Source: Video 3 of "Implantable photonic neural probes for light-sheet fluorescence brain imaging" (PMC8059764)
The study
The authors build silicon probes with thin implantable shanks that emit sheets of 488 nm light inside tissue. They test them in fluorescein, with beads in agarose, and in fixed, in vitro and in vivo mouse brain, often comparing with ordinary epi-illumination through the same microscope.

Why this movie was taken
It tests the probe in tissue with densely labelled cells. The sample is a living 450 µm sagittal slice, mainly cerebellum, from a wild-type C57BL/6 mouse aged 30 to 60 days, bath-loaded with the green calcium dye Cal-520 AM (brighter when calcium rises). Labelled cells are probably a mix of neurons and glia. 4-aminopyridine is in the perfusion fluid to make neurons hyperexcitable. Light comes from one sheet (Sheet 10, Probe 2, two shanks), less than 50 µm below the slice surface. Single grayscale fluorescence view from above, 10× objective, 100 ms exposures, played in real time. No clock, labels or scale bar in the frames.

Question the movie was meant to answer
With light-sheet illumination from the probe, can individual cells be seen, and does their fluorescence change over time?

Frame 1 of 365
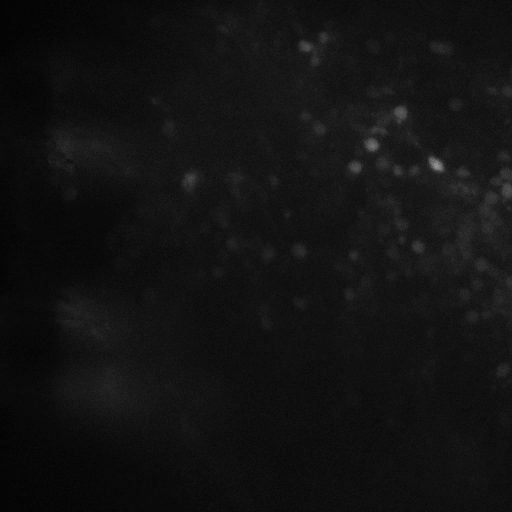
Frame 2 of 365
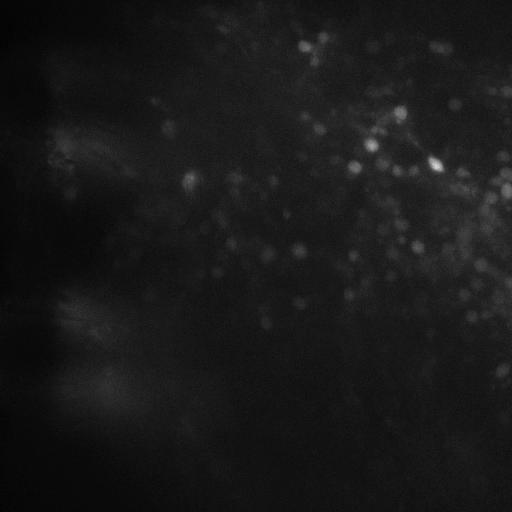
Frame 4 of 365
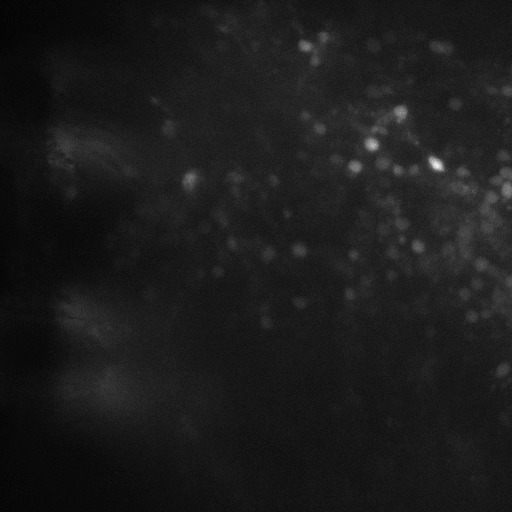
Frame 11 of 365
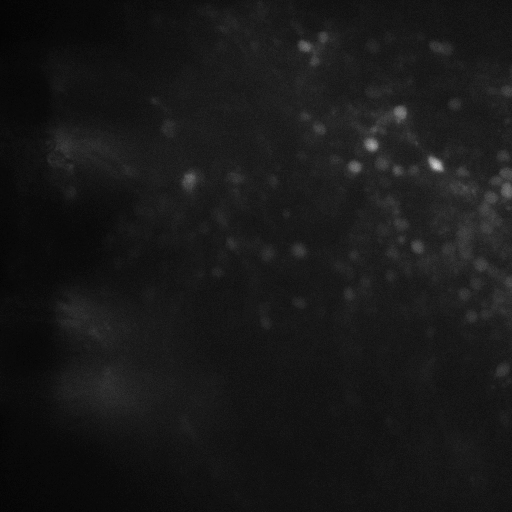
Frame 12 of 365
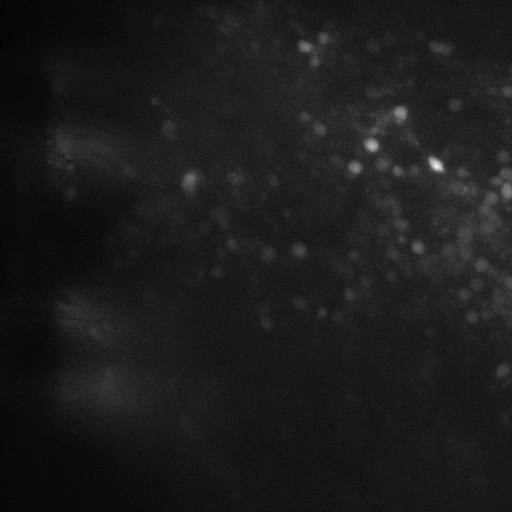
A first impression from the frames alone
Three separated profiles decay together at the start, stay quiet for over 10 s, then take up calcium in the same frame. Seen: all three are raised at frame 1, fade in parallel, are lost or dim by about frame 49, and return almost fully in one frame near frame 152 (15.1 s) while the surrounding light falls. They hold for several frames, and the two best-resolved ones decay in step, reaching half about 1.8 s after onset. Other active cells close by do not join. Inference: a small repeating ensemble, coupled electrically, driven by a shared input, or made of parts of one neuron. The initial fading was not seen to begin, so only one common onset is observed.

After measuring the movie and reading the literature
Small cell groups fire together in cerebellar slice
In a drugged slice of mouse cerebellum, four small bright spots within about 45 micrometres take up calcium in the same tenth of a second, once, after a shared fade at the start, and a few other small groups in the same field also rise together, which the source paper does not mention.

The event is real, but only one onset of it was filmed. Three sites fade from the first frames, stay flat for about ten seconds, then rise together at frame 151, one frame earlier than reported, from about a tenth to nine tenths of peak in one 100 ms exposure. All fall to half in 2.0 s. The opening fade is only roughly parallel (half-times 1.2-1.8 s), and its start was not seen. A fourth profile clearly belongs. Neighbours, global light and the spindle cell do not jump; drift and saturation are negligible.

Is it more than chance? Four of 30 single-event sites share frame 151, and four others share frame 115. Chance gives 0.0003, or 0.0025 with a stricter shuffle. After removing a light step and close pairs, 18 site pairs still share two or more onsets against 6.6 expected. Joint firing is thus a property of this field, although most coincidences are what chance would give (240 against 197).

Does the group hold together? This could not be tested: all four members are silent in the 19.7 s companion movie, which neither confirms nor refutes the ensemble. Four other groups were testable there. Two co-fired again (4 of 4 and 1 of 1 events); two came apart, with 1 of 5 and 1 of 2 members firing alone. Those two are therefore probably separate cells, not fixed units. That says nothing direct about the four profiles here. The paper's event-count map gives them about 2, 3, 4 and 1 events, by eye, a weak sign of independence.

The cause is untested. Shared input to a few granule-like cells is my best guess (45%): granule cells converging on presumed mossy terminals, and answering together to stimulation, are described in slices (PMC3995049). Rosettes of a single mossy fibre fit the spacing (30%), and the perfect joint behaviour of the four members favours this. Coupled Golgi cells are possible (13%). Deciding needs dye filling, paired recording and blockers.

The source paper plots six other cells and maps counts without timing; Figs. 8, 13, 14 and 15 and the supplement passages I read say nothing of co-firing. What is left as new is a modest, unreported case: spontaneous joint calcium rises in a few small profiles of one slice in 4-AP.

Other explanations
(1) Rosettes of one mossy fibre, or parts of one neuron, about 30%. For: 4 of 4 members always act together; spacings of 13-28 um between neighbours fit rosettes 5-20 um wide every 20-80 um (PMC4676200); two other groups co-fire in both movies, B 4 of 4 times and E 1 of 1 time in S4. Against: soma-like profiles, unequal Fig. 8(b) counts; a missing bridge does not exclude a thin axon. (2) Electrically coupled interneurons, about 13%. For: Golgi coupling reaches ~100-150 um (PMC2954316). Against: profiles ~6 x 4 um FWHM after filtering, small for Golgi somata; silence for ~10 s is unlike a pacemaking cell (PMC2954316 reports spontaneous firing). (3) Chance, about 7%: P = 0.0003-0.0025 for the frame count, but the sites were picked after the fact. (4) Light or optical artefact, about 3%: neighbours and global light do not jump; 9 sites fall at switch-on, within the later range of 1-14. (5) Glia, about 2%: onset too fast, no spread seen.

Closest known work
Nearest, PMC3995049 (opened): AM-dye imaging of many granule cells in cerebellar slices, three granule cells converging on a presumed mossy terminal, joint responses to mossy fibre stimulation. Same: small cells in a bulk-loaded slice active together. Differs: electrically evoked, Fura-2, no 4-AP. What is left as new: spontaneous co-rising of a few sparse profiles in 4-AP. PMC2954316 (opened): coupled Golgi cells synchronise; paired recording, other cell type. PMC4676200 (opened): rosette size and spacing, anatomy only. PMC3411825 (opened): granule-layer imaging in awake mice, state-dependent activity. PMC4612437 (not opened): brush cells drive granule cells, spontaneous events in slices. PMC3653920 (not opened): 4-AP plus bicuculline seizures by calcium imaging in thalamocingulate slices. Ten title-and-abstract searches found no spontaneous sparse groups in 4-AP cerebellar slices; this is a limited search.

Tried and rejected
Light-onset artefact: frame 1 is partly lit (mean 18 against 24-26), but only 9 sites fall at the start (later range 1-14) and S4 shows no excess. Drift under 0.5 px, at most 2 saturated pixels, no repeated frames. Hidden shared signal between events: r from -0.25 to 0.23 across the four sites, none convincing. Group B as a trigger: it starts ~0.1 s before this group at 149-150, but this group ignores its other events. Inflation by the light step at 170-180 and by close pairs: removed, and excess pairs fell from 25 to 18 but stayed above the null; total coincidences at >= 30 px are only 240 against 197 (jitter p = 0.007). Onset agreement of ~10 ms, suggested by the equal foot in frame 150, is not claimed: compression and rolling shutter could mimic it.

